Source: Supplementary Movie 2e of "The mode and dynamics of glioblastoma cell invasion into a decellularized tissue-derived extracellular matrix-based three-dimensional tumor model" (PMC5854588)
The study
The authors remove the cells from human glioblastoma patients' brain tissue, turn the remaining extracellular matrix into a hydrogel (pdECM, blended 10:1 by volume with collagen solution), embed patient-derived glioblastoma cells grown as tumorspheres, and film how cells leave the spheres and move through the gel.

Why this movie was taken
It is one of a set of close-up, single-cell movies (2a to 2f) used to compare migration among cells of different shape in the pdECM hydrogel. No inhibitor is mentioned for this set. It is a single grey-scale panel that looks like transmitted light, with no fluorescent marker evident; 15 frames. The invasion assay ran up to 72 h, but the frame interval and the real times of this clip are not given. The white bar is unlabelled; the related figure panels use a 100 µm bar, so it is probably 100 µm, but this is not certain.

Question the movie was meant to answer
How do the shape, edge and position of individual cells in this matrix behave over time?

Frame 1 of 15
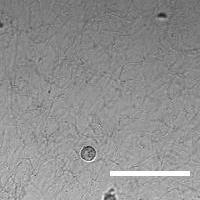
A single patient-derived glioblastoma cell sits in a fibrous gel of brain-tissue matrix blended with collagen, and it is rounded up, with no polarity yet. Its outline is almost a perfect circle, about 19 µm across if the bar is 100 µm, with granular contents and no clear protrusion, so cortical actomyosin tension is probably balanced all round and adhesion to the fibres is weak or unpolarised. Such a sphere could be a cell pausing in an amoeboid state, one rounded for mitosis, or one that has not yet spread; one frame cannot separate these, though the smooth, intact edge argues against late apoptotic breakup.

The thin fibres around it are the cell's substrate and also its obstacle. In other 3D matrices, mesenchymal cells extend actin-driven protrusions, grip fibres through integrins, pull, and often digest a path with proteases, whereas amoeboid cells rely on cortical contraction, blebs and squeezing through pores. Glioblastoma cells can switch between these modes. The movie asks which the cell adopts here, through its shape, its edge and its displacement. The fibres beside it show no obvious alignment toward it, so there is no sign yet of strong pulling. A second, irregular cell or cluster lies partly in view nearby.

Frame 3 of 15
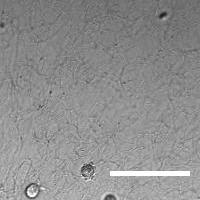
The cell has begun to migrate, keeping a round body while its edge becomes highly active. Its body first moved about 12 µm behind a short, forked protrusion, then about 10 µm more into the space the fork had occupied. It travelled just over one cell diameter in all (if the bar is 100 µm), while fixed matrix landmarks barely shifted, so the gel did not simply carry it. This makes mitotic rounding a less likely reading of the first frame.

By now the single fork is gone and small knobs ring the cell, so the protrusions turn over within a frame interval. They are probably blebs driven by cortical contraction, or short actin-rich protrusions probing fibres; this contrast cannot separate them. Apoptotic blebbing is still possible, but the directed move argues against it. Rounded movement without an elongated, anchored front favours an amoeboid-like mode. The partly visible cell has lost its lobed process and rounded, and a third cell, round with a small pointed process, has come into view.

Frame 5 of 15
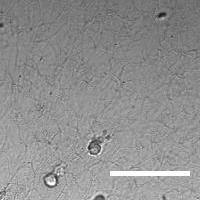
The cell has reversed its polarity and doubled back. It pulled in the knobs around its edge, became smooth with one small point on the side away from the earlier fork, and moved about 7 µm back the way it had come. It then advanced about 24 µm in the next interval (if the bar is 100 µm), so its body now lies only about 10 µm from where it began, and it holds a lobed protrusion, most of a cell diameter long, ahead of a still-round body. A ring of short protrusions with no dominant front may be the state in which the cell was free to choose a new leading pole. Resorption of the knobs and continued travel make apoptotic blebbing unlikely.

The neighbouring cell moved a similar distance, about 28 µm, behind its own lobed front. The two paths differ by about 40–45°, although the fronts now point much the same way. Matrix landmarks barely shifted, so gel drift does not explain this; a shared cue, such as a gradient or local fibre structure, is possible but weakly supported.

The earlier amoeboid reading needs softening, because the front is now extended. Actin-driven branches gripping fibres, or blebs pushing through pores, could both produce it, with contraction probably bringing the body forward.

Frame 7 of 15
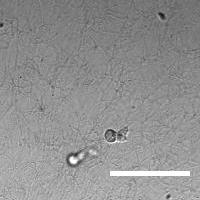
The cell is moving in a two-step cycle: its front extends, then the rounded body is drawn up behind. First the body surged about 19 µm (if the bar is 100 µm) into the space its lobed front had held, becoming teardrop-shaped with a short forked tip. It then moved only about 6 µm while a broad, ragged fan spread ahead, joined to the re-rounded body by a narrow waist, and the path turned slightly. The waist may mark a tight matrix pore, with the stiff nucleus probably still behind it; cytokinesis could also pinch a cell, but this irregular fan occupies the usual leading position.

The neighbour advanced about 18 then 21 µm, briefly holding two processes, one thin and straight, before a single thick, knob-tipped one remained. It is increasingly out of focus, so it may also be moving in depth.

The fan and thin process favour actin-driven protrusion over pure blebbing, suggesting a mixed mode. Matrix landmarks stay put, so any traction is weak, brief or unresolved.

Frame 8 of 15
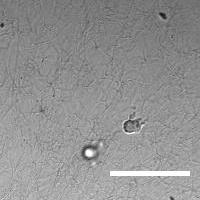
The cell has completed the second step of its cycle: it pulled its body through the narrow waist and merged it with the fan. The body advanced about 27 µm (if the bar is 100 µm), its longest step in these notes, to where the fan's leading tip had been. Body and fan are now one compact, slightly oval cell, so the waist was not a division furrow. A pore that delayed the nucleus and then let it through remains a good explanation; rear contraction probably drove the surge, but myosin is not visible here.

The front has already split into a stubby process on one side and finer prongs ahead, as if the cell were testing several routes. A faint line behind it could be a retraction fibre or simply a matrix fibre.

The neighbour moved about 22 µm the same way and lost its long process. Two small knobs remain, one ahead of it and one on its flank, so it too may be probing more than one direction. Matrix landmarks moved far less than either cell, so both still travel with little lasting deformation of the gel.

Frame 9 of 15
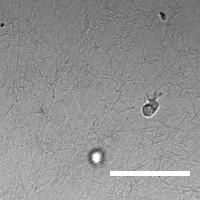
The cell has resolved its competing prongs into one front and made its longest step so far, about 32 µm (if the bar is 100 µm). It travelled diagonally between the directions of the earlier stubby process and finer prongs, so they may have shared the pull, or been withdrawn while a new front formed between them. The round, granular rear probably holds the nucleus, with a smaller lobe pressed against it in front. A short neck ahead opens into a crown of about three thin prongs, while the rear edge is smooth and has no visible tail. Branching at the front with a compact rear fits actin-driven probing coupled to rear contraction, although neither is labelled.

The neighbour moved only about 10 µm, on a different heading, and looks rounded without visible knobs, though defocus could hide them. This divergence weakens the idea of one shared cue and suggests each cell runs its own extend-and-pause cycle. The main matrix landmarks remain in place.

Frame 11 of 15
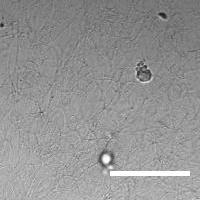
The cell keeps its extend-then-pull cycle, but the front changes character. Its body first advanced about 20 µm (if the bar is 100 µm) behind a thick neck ending in two knob-tipped prongs. It then moved another 26 µm, veering to the side of one prong and shortening the neck. The other prong was probably withdrawn as the cell committed to one route.

The front is now a compact cluster of small rounded lobes, while the rear stays smooth. These could be blebs, or prongs buckled and folded as the body caught up, so bleb-like and branched fronts may alternate in the same cell. Lobes confined to the leading side of a travelling cell argue against apoptosis.

The neighbour paused, moving only 2–3 µm, and extended a process on the side it had last been moving toward. It then travelled about 11 µm roughly that way, leaving two rounded lobes there, so it repeats the extend-then-pull cycle. A thin strand on its opposite side seems to link it to a fibre junction. Fibres elsewhere sharpened at the same time, so this is more likely an existing fibre brought into focus than a new grip or a fibre pulled taut. Fixed landmarks stay put, but fibres are hard to follow through this focus change.

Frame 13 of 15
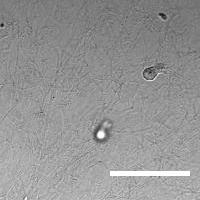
The cell has dismantled its front, paused as a sphere, and repolarised in a new direction. Its clustered front lobes disappeared while the body barely moved, leaving a round cell with a finely beaded edge. It then shifted about 8 µm (if the bar is 100 µm) and put out a broad, ragged protrusion tapering into thin extensions, turned some 70–80° from the old front. Loss of local adhesion, a blocked pore or spontaneous switching of polarity could cause this reset. As in its earlier reversal, the single front was lost before a new one formed, which supports reading the first frame's sphere as a migratory pause.

The neighbour also switched polarity, turning about 120° and losing the lobes on its former leading side. No rounded intermediate was caught. It surged about 33 µm, ending beside the place where the fibre junction had been, then stopped while its forked front shortened slightly. The strand could have guided it, but neither grip nor pulling is shown. The junction is now hard to see, perhaps hidden by the defocused cell or out of focus, though displacement or remodelling is possible; fixed landmarks stay put.

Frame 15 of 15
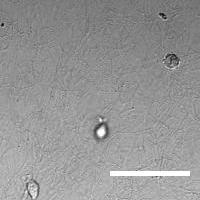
The cell commits to its new direction, then resets again. Its body advances about 30 µm (if the bar is 100 µm) into and past the space of the broad protrusion, so that protrusion was a working front. A short pair of knobbed lobes leads at first; the cell then withdraws them and stays almost in place (about 3 µm), ending as a beaded, granular sphere about 19 µm across. This probably reflects lost front adhesion or evenly spread cortical tension before repolarisation, though the clip ends too soon to exclude mitotic rounding.

The neighbour nearly stalls while remodelling its front from a blunt fork to thin prongs to two small knobs, so protruding alone does not move a cell. Another cell enters with a ragged, lobed front, and its body follows, repeating the extend-then-pull cycle; its body is oval and drawn out toward the rear, less round than the others. Fixed landmarks stay put. Overall, the two cells followed throughout keep compact bodies with short-lived branched or lobed fronts and move in bursts, consistent with a mixed, amoeboid-like mode.

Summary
These patient-derived glioblastoma cells migrate individually through brain-matrix gel by cycling: the front probes, the rounded body is drawn forward, and polarity is sometimes reset. Real times are unknown, so I use frames and assume a 100 µm bar. The tracked cell began as a sphere (1), moved about 21 µm behind a short fork and grew a ring of knobs (3), then reversed and doubled back behind a lobed front, lying only about 10 µm from its start at frame 5. A broad fan joined by a narrow waist (7) was followed by the body passing through (8). Long steps continued to frame 11. The front then collapsed, and by frame 13 a new one had formed 70–80° away. The body advanced there before the cell rounded again (15).

Its path was about 225 µm for a net travel of about 155 µm, nearly all of it after frame 5. The neighbour travelled about 85–90 µm net from frame 5 to 15. Contraction probably moves the bodies, but it is not labelled.

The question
The movie answers the descriptive question clearly for one cell, with support from a neighbour, but only partly overall. Shape stays compact and alternates between sphere (1, 12, 15), teardrop, and body with branched or lobed front (5, 8, 11). The edge is smooth at the rear and short-lived protrusions concentrate at the front, apart from ring-like knobs (3) and fine beading (12, 15). Position changes in bursts and pauses: up to about 31 µm per interval for this cell, then as little as 1 µm. A mixed, amoeboid-like mode fits. The clip gives no real speeds and cannot separate blebs from actin-rich protrusions. It lacks a cell with long, stable processes for comparison; companion clips (2a, 2d) do show spindle-shaped cells and cells with long, thin processes.

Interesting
First, loss of a single front precedes the tracked cell's two largest turns: knobs all round before the reversal (3–4), and a sphere before the 70–80° turn (12–13). Losing the front may erase polarity and let the cell choose a new route. Confidence is moderate for the sequence and low for the cause, because it is two turns in one cell, and the neighbour turned about 120° (11–12) without a sphere being caught. Imaging Rac or Cdc42 activity with myosin across many resets, at shorter intervals, would test this; a chromatin label would exclude mitosis.

Second, the body lagged behind a narrow waist (7), then surged about 27 µm (8). The nucleus may limit passage through a pore. Confidence is low to moderate, because neither nucleus nor pore is resolved. Nuclear and fibre labels, varied gel density, and lamin A/C or myosin perturbation would test it.

Third, cells travelled far while distant landmarks stayed fixed to within about 2 µm. Propulsion may need only weak or brief adhesion. Confidence is moderate that large, lasting deformation is absent at a distance, but low for the mechanism: fibres beside the cells could rarely be followed, and the neighbour's strand (11) is more likely a fibre coming into focus than evidence of gripping. Bead-based 3D traction measurement with integrin, ROCK or protease inhibition would test it.

